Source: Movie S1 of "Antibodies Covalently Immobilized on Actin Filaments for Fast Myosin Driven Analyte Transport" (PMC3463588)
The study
The authors chemically link antibodies to actin filaments from rabbit skeletal muscle and test, in an in vitro motility assay with purified proteins (no cells), how such filaments carrying bound antigen behave on a surface coated with heavy meromyosin (HMM), the motor fragment of fast muscle myosin II.

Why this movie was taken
It films one field before and after MgATP, the motor's fuel, is added. Actin filaments (25 nM) conjugated with anti-rabbit IgG are adsorbed to HMM (applied at 120 µg/mL) on a silanized (TMCS) coverslip at 28–30 °C. The antigen, rhodamine-labelled rabbit IgG, is the fluorescent signal (white on black), seen by epifluorescence with a TRITC filter set and an EMCCD camera. The actin itself is not shown in this channel; signal may also come from rhodamine-IgG stuck to the surface. Single panel. The printed clock runs from 0.0 to 9.0 s, about 0.2 s per frame; the moment of MgATP addition is not marked. Scale bar 10 µm.

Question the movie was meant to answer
How do the position and appearance of the fluorescent antigen signals compare before and after MgATP is added?

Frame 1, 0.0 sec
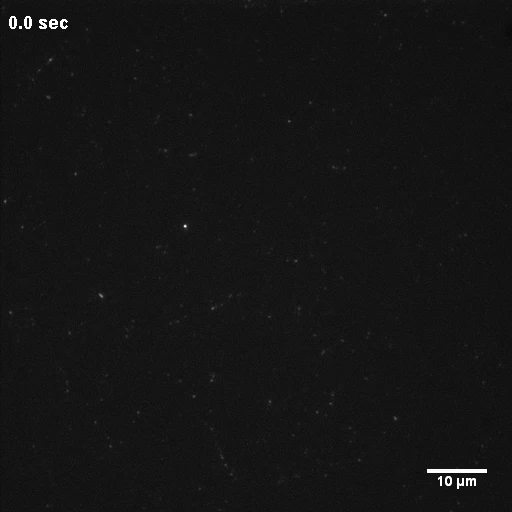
The system is a stripped-down muscle motor: HMM fragments of fast myosin II stand on the silanized glass, and actin filaments lie across them carrying covalently linked anti-rabbit IgG, which in turn holds rhodamine-labelled rabbit IgG as cargo. Without nucleotide, HMM heads are known to grip actin in the tight rigor state. MgATP releases each head, and its hydrolysis re-primes the head to rebind and stroke, so that many heads together slide a filament along its axis. The experiment asks whether filaments still do this with antibody and antigen attached, and whether the antigen travels with them.

At clock zero the field is presumably still without ATP, although a single frame cannot show that the filaments are immobile. The antigen appears as sparse, mostly dim puncta. Several line up in broken rows, including a gently curved one roughly 8–9 µm long near the bottom of the field, as expected if IgG decorates an unseen filament at scattered sites. Isolated puncta could be antigen on short or sparsely loaded filaments, or rhodamine-IgG stuck to the surface. The single very bright spot is probably an aggregate. Coordinated movement after MgATP would help separate filament-borne antigen from stuck antigen.

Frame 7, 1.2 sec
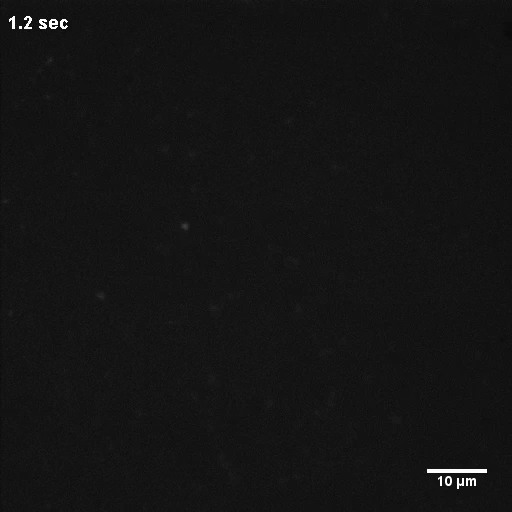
The filaments stay locked to HMM for the first second: from 0.0 to 1.0 s every antigen punctum holds its place, and the broken rows keep their spacing and curvature. Fast-muscle HMM at this temperature typically slides actin at several µm per second, so working motors would have shifted the rows by many punctum widths. This stillness supports the earlier presumption of a rigor state without ATP, with many heads pinning each filament so firmly that even sideways wobble of the antigen is not visible. It cannot yet separate filament-borne IgG from IgG stuck to the glass, since both would be still.

At 1.2 s the antigen has probably not come off. The puncta blur and fade together within one frame, including the bright probable aggregate, while those still detectable remain in place, which fits loss of focus. Adding the MgATP solution may have disturbed the focus, but no sliding is visible yet.

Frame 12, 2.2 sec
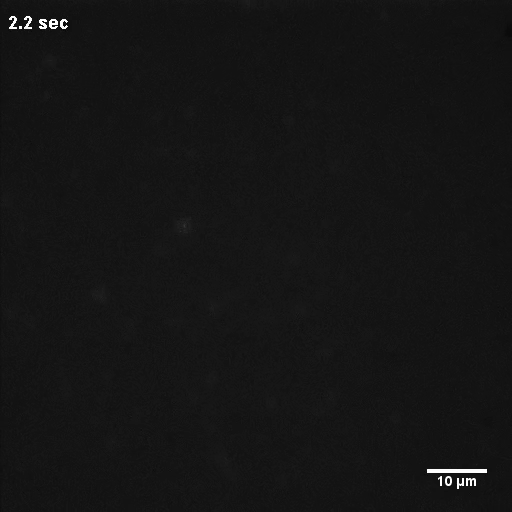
The antigen is still on the surface, and its disappearance was a loss of focus, as suspected: almost nothing is detectable at 1.8 s, yet by 2.2 s the probable aggregate and the next-brightest punctum are back at their old positions as broad, faint halos. Antigen that had dissociated and diffused away would not return to the same two places.

Those two antigen deposits made no visible net movement over this second, while a filament driven by working HMM would typically have carried its cargo several µm. Either MgATP has not reached them yet, or they are stuck to the glass or held by inactive heads.

The dimmer antigen in the broken rows is too blurred to follow, so the state of those filaments is unknown. At millimolar ATP, HMM heads are known to leave rigor within milliseconds, so sliding could begin unseen if the fuel is arriving during this disturbance. The test is where these puncta lie once focus returns.

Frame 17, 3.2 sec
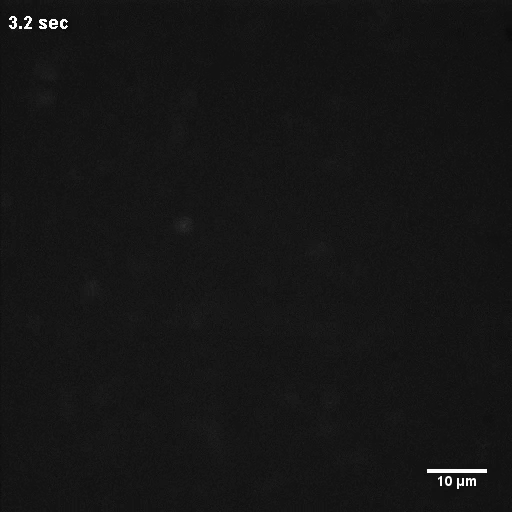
The filaments stay in rigor until at least 2.6 s, then some probably begin to slide. When focus returns at 2.4–2.6 s, the antigen puncta, including the curved row, lie where they were at the start. The first disturbance therefore passed without setting off visible sliding, and HMM was still holding the filaments.

A second loss of focus hides most of the antigen at 2.8–3.0 s. By 3.2 s the probable aggregate is in its old place, but the next-brightest punctum has shifted about 2 µm and a blurred punctum below the aggregate lies about 3 µm from the nearest starting one. The curved row itself has probably slid some 4 µm along its own axis, the direction in which HMM would pull a filament. Unequal shifts beside a fixed spot argue against stage drift. Covered in at most 0.6 s, they imply at least 3–7 µm/s, plausible for fast-muscle HMM using ATP. MgATP has therefore probably arrived, though blur makes identities and distances tentative.

The next-brightest punctum now looks filament-borne rather than stuck, while the aggregate has not moved.

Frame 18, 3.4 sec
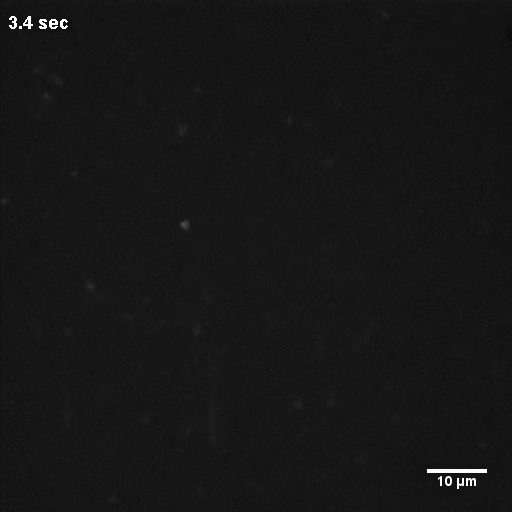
Some filaments now look as if they are sliding with their antigen still attached, which strengthens the case that MgATP has reached HMM. As focus sharpens at 3.4 s, the probable aggregate stays put, while a dim punctum well below it and another to the right of the curved row's old place lie about 1.4 µm from their blurred positions at 3.2 s, in different directions. That implies roughly 7 µm/s, reasonable for fast-muscle HMM, although residual blur makes the distances rough. The next-brightest punctum hardly advances in the same step, so filaments may not all be at full speed yet.

Low in the field, dim antigen forms a narrow streak several µm long. Too long for one punctum's movement in 0.2 s, it is probably several IgG sites on one filament, smeared along its axis as heads pull it lengthwise. It lies just ahead of the curved row's old place, which is now empty, so it is probably that row's filament on the move.

The upper halo at 3.2 s now resolves into two puncta: one at a starting position and one about 3.6 µm from the nearest bright starting punctum. Many other puncta moved little, so they may be stuck to the glass or on stalled filaments.

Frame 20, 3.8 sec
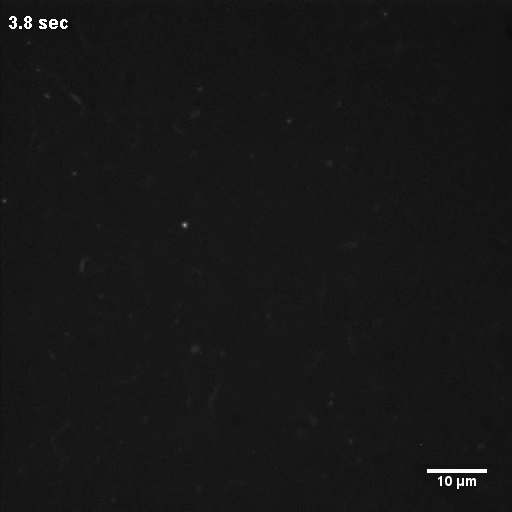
HMM is now clearly sliding some filaments, and the antigen travels with them. A punctum beside two stationary ones, far up and left of the probable aggregate, moves about 2.2 µm in each 0.2 s step along a nearly straight path. The punctum that was next-brightest at the start covers 1.7–1.9 µm per step and ends as a bent streak, as if its filament is turning. Both were immobile before the focus losses, so antigen pinned in rigor is now being carried. The roughly 8–11 µm/s these imply is close to what fast-muscle HMM usually achieves at this temperature with ample ATP.

As focus sharpens, the aggregate and several dim puncta shrink to fixed points while the moving antigen stretches along its path, so the streaks reflect motion. Different filaments head in different directions, which argues against flow or drift and fits randomly oriented actin polarity. The long faint streak, probably the former curved row, also advances lengthwise and begins to curve.

A dim punctum stays at the place the next-brightest one left. It could be antigen left behind, or IgG that was beside it on the glass all along. The other fixed puncta could likewise be IgG on the glass or antigen on filaments that HMM still holds.

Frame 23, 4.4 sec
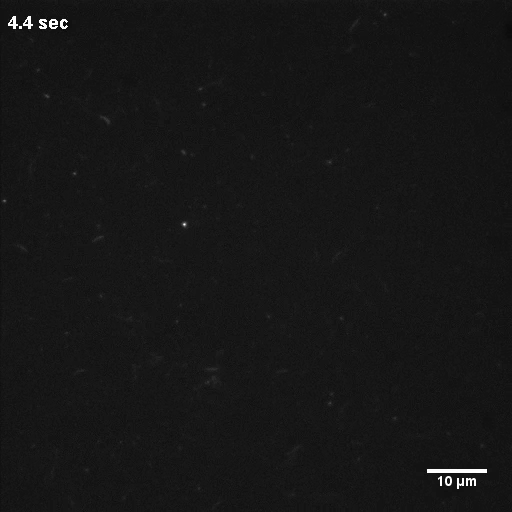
HMM is now moving antigen-bearing filaments at a steady speed, and the antigen stays on. The punctum that left the two stationary ones covers about 2 µm in each of three successive steps, and the formerly next-brightest one about 1.7–2.1 µm, so both hold roughly 8.5–10.5 µm/s without pausing. Steady speed through a smooth turn, as the second swings well away from its original heading, fits a filament whose leading tip finds new heads in varying directions while the rest follows its track.

The dim punctum that was already sliding below the aggregate looked compact at 3.8 s, then stretches into a streak and turns at about 1.6–1.8 µm per step. The long faint streak near it curls into a tight arc, then a clump, advancing little; its front may be snagged while heads behind keep pushing.

Some filaments stop again soon after setting off. Above the aggregate, puncta sit still by 4.2–4.4 s at places that were empty before the focus losses, so their filaments must have slid there and been caught. Conversely, at least two puncta that had held since the start vanish between 4.2 and 4.4 s. Their filaments may have let go late, though detachment or bleaching would look alike. The aggregate and several other puncta stay fixed.

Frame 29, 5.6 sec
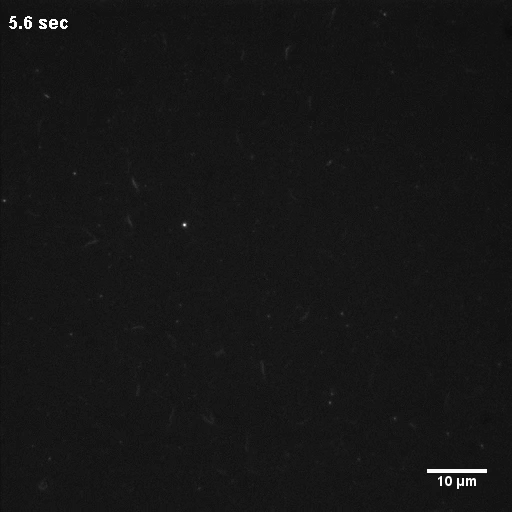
HMM continues to carry antigen without visible loss. The streak nearing the probable aggregate travels about 12 µm in 1.2 s along a winding path, and its antigen signal stays about as strong as before it moved. A second streak, well to its left, also covers about 2 µm per step. Both hold roughly 10 µm/s, so the antibody link and its antigen withstand sustained pulling.

The streak between them runs at similar speed until 5.2 s, then its midpoint hardly shifts by 5.4 s while it bends, and at 5.6 s it lies further back. Its filament has probably made a tight turn, though a crossing filament could mislead.

Above the aggregate, the few puncta that were still at 4.4 s smear and shift between 4.6 and 5.0 s, then leave. Because they had slid to these places only after MgATP arrived, this is the release of filaments caught for about 0.4–1 s, not a late escape from the first rigor state. A brief grip by an inactive head, or a snag on the surface, could do this. The low clump also gives way to separate streaks by 5.0 s, so that snag was probably temporary too. In contrast, another dim streak, to the right and below the aggregate, slows at 4.4 s and from 4.8 s stays fixed as a punctum, so sliding antigen can turn into a fixed point. The aggregate and other fixed puncta remain.

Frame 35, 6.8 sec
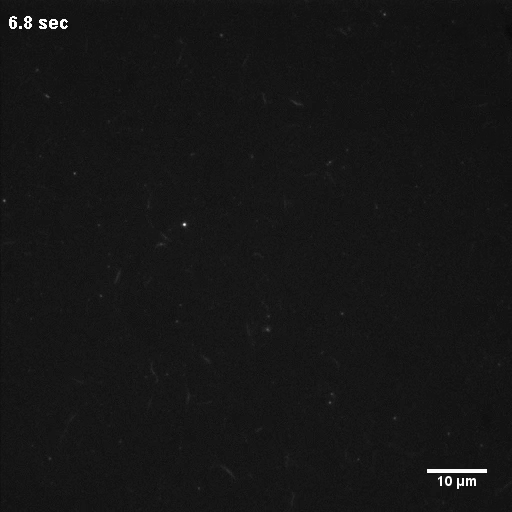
HMM keeps most tracked antigen moving, but one filament now appears to stall with its cargo still on. A streak below and to the right of the probable aggregate advances about 1.6–2.2 µm per 0.2 s step until 6.2 s and slows by 6.4 s beside a fixed punctum. It then holds still at 6.6–6.8 s as a compact, brighter spot, since its light is no longer smeared by motion. An inactive head gripping actin, a known obstacle in this assay (PMC6494787), or the antibody or antigen catching on the surface, could pin it.

Another filament probably loses antigen. The streak that had been nearing the aggregate slows from about 2 to 0.7 µm per step at 6.2 s, and its signal, steady until then, falls by more than half by 6.6 s. A faint tail threads onward along the same track, and by 6.8 s a dim punctum marks the spot where it slowed. A link may have broken during a snag, although bleaching could also remove the signal.

Left of the aggregate, two streaks meet in a T at 6.2 s and separate by 6.4 s. One continues toward the aggregate at roughly 8–10 µm/s; the other lags briefly, then moves away at similar speed. The simplest reading is that the filaments cross without lasting capture by their bulky cargo.

Farther left and below, a punctum fixed since the start begins to creep at 5.8 s and glides away as a faint streak by 6.4 s, a genuinely late release.

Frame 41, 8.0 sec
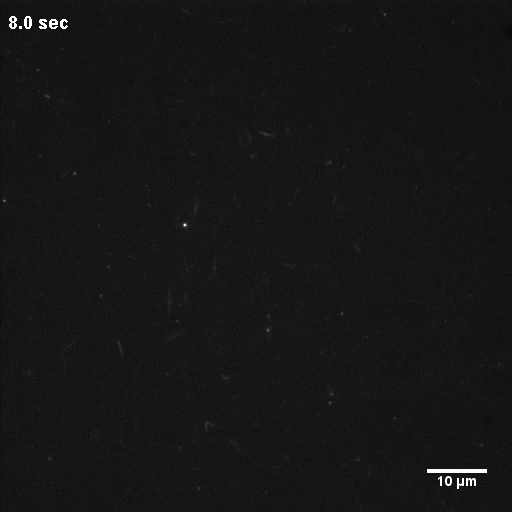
HMM keeps transporting antigen at full speed, but another filament now appears to become trapped. A streak to the lower left of the previously stalled spot advances about 1.7–2 µm per step until 7.2 s. From 7.4 to 8.0 s it stays within roughly 0.8 µm, changing from upright to arched to flat. A filament gripped near its front while heads behind keep pushing would bend and swivel like this, though a very tight circling path could look similar. The earlier stalled spot has not resumed, so it was more than a brief pause.

Other filaments travel freely. One left of these covers about 12 µm on a smooth curve at roughly 10 µm/s, passing close to a fixed punctum without being caught. Another, well above and right of the aggregate, makes a U-turn, and one low in the field turns sharply around 7.6 s and continues. All still carry visible antigen, so cargo remains compatible with steering and sustained sliding, while occasional pinning may come from the cargo or from inactive heads.

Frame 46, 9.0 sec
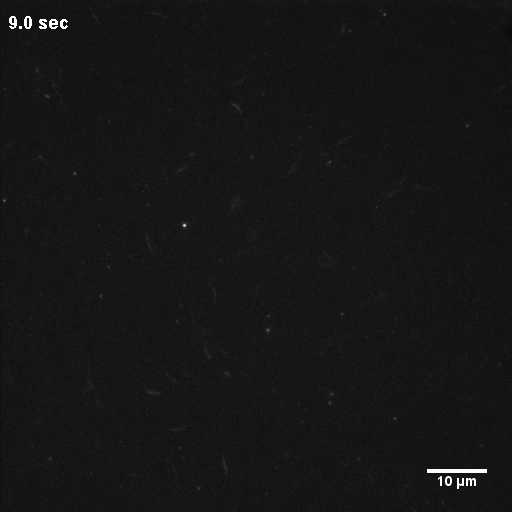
HMM is still carrying antigen at full speed as the movie ends, and one filament shows that a hold can be brief. Well above and right of the probable aggregate, a streak's advance drops from about 1.4 to 0.5 µm per step between 8.2 and 8.4 s while its light becomes more compact. It then resumes at about 1.6 µm per step on a steeper heading, as if a transient grip released and its tip found heads in a new direction.

Two other filaments do not pause: one at lower left covers about 9–10 µm along a gentle curve, while another passes the aggregate, turns through more than a right angle and keeps going. The trapped filament stays within about 1 µm, so its hold is much firmer.

Overall, antigen that was pinned as puncta before MgATP now moves as streaks along independent paths, evidence that many links survive sliding. The aggregate and other fixed puncta may be surface-bound. Without unmodified actin for comparison, a modest slowing cannot be excluded.

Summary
Surface-bound HMM, a fast-muscle myosin fragment, grips actin in rigor without ATP; MgATP releases the heads and powers the cycle of binding and stroking that slides filaments lengthwise. Antibody links let rhodamine-IgG report on the unseen actin. From 0.0 to 1.0 s the antigen puncta, some in broken rows, held still, as expected for rigor. Focus was lost around 1.2–2.2 s, but at 2.4–2.6 s the puncta lay where they began. After a second loss at 2.8–3.0 s, several were displaced by 2–4 µm at 3.2 s and sliding was clear by 3.8 s, so MgATP probably reached these filaments between 2.6 and 3.2 s. From then to 9.0 s, streaks moved in independent directions, mostly at 8–10 µm/s, turning and crossing. Two bright puncta could be followed from their rigor positions into long runs, but one of them lost more than half its signal at 6.2–6.6 s. Some filaments were caught for 0.4–1 s and released. One stalled at 6.6 s and another was trapped from 7.4 s, both until the end; a third paused only briefly near 8.4 s. The probable aggregate and many puncta never moved.

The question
Before MgATP, the antigen appeared as stationary puncta, some aligned along presumed filaments (0.0–1.0 s, again at 2.4–2.6 s). Afterwards, much of it appeared as streaks changing position in every frame (3.8–9.0 s). Of about 170 clear starting puncta, roughly three quarters had left their places; about a quarter of the sites still held antigen at 5–9 s. Streaks about as long as one frame's travel fit motion during exposure, and stalled antigen became compact again. The movie answers the question clearly for position and appearance: HMM slid filaments with antigen attached. It is only partial on timing, because ATP addition is unmarked and defocus hides the onset, and on the fraction of filaments moving, because actin is unseen. A companion movie of the same field about 100 s later, which also shows actin, finds fixed actin at the aggregate and at several other bright fixed puncta but none at others, so fixed antigen is probably a mixture of pinned filaments and IgG on the glass.

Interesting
1. Some antigen may be left behind. The next-brightest starting punctum departs as a streak, yet a dim punctum remains at its site to the end. In the companion movie antigen is still there without detectable actin, as expected for IgG on the glass, but it may have been there beforehand. The other bright streak loses most of its signal at 6.2–6.6 s, and a dim fixed punctum appears where it slowed. Links may break during snags, or the dye may bleach. Confidence is moderate for the loss, low for the cause; simultaneous two-colour imaging of actin and IgG would test this.

2. Cargo-bearing filaments sometimes become pinned, for over 2 s in one case. A punctum about 13 µm right of the stalled spot, absent at the start, formed when a sliding streak slowed and stopped at 4.4–4.8 s. At the stalled spot itself, both antigen and actin are still found about 100 s later, so some holds may be very long. Inactive heads, known obstacles in this assay (PMC6494787), or antibody catching on the surface could do this; other side-attached cargoes lower the fraction of motile filaments but hardly their speed (PMC3578877). The pinning is fairly certain, the cause unknown. Compare unmodified actin, vary antibody density, and remove inactive HMM.

3. Most filaments started together, but a few seemed to escape rigor late: one punctum fixed from the start crept off only at 5.8 s, and at least two others vanished at 4.4 s. Stubborn heads or uneven ATP arrival could explain it, although neighbours were already moving. Confidence is moderate for the first case and low for the others, where bleaching would look alike; caged ATP would synchronise the start.

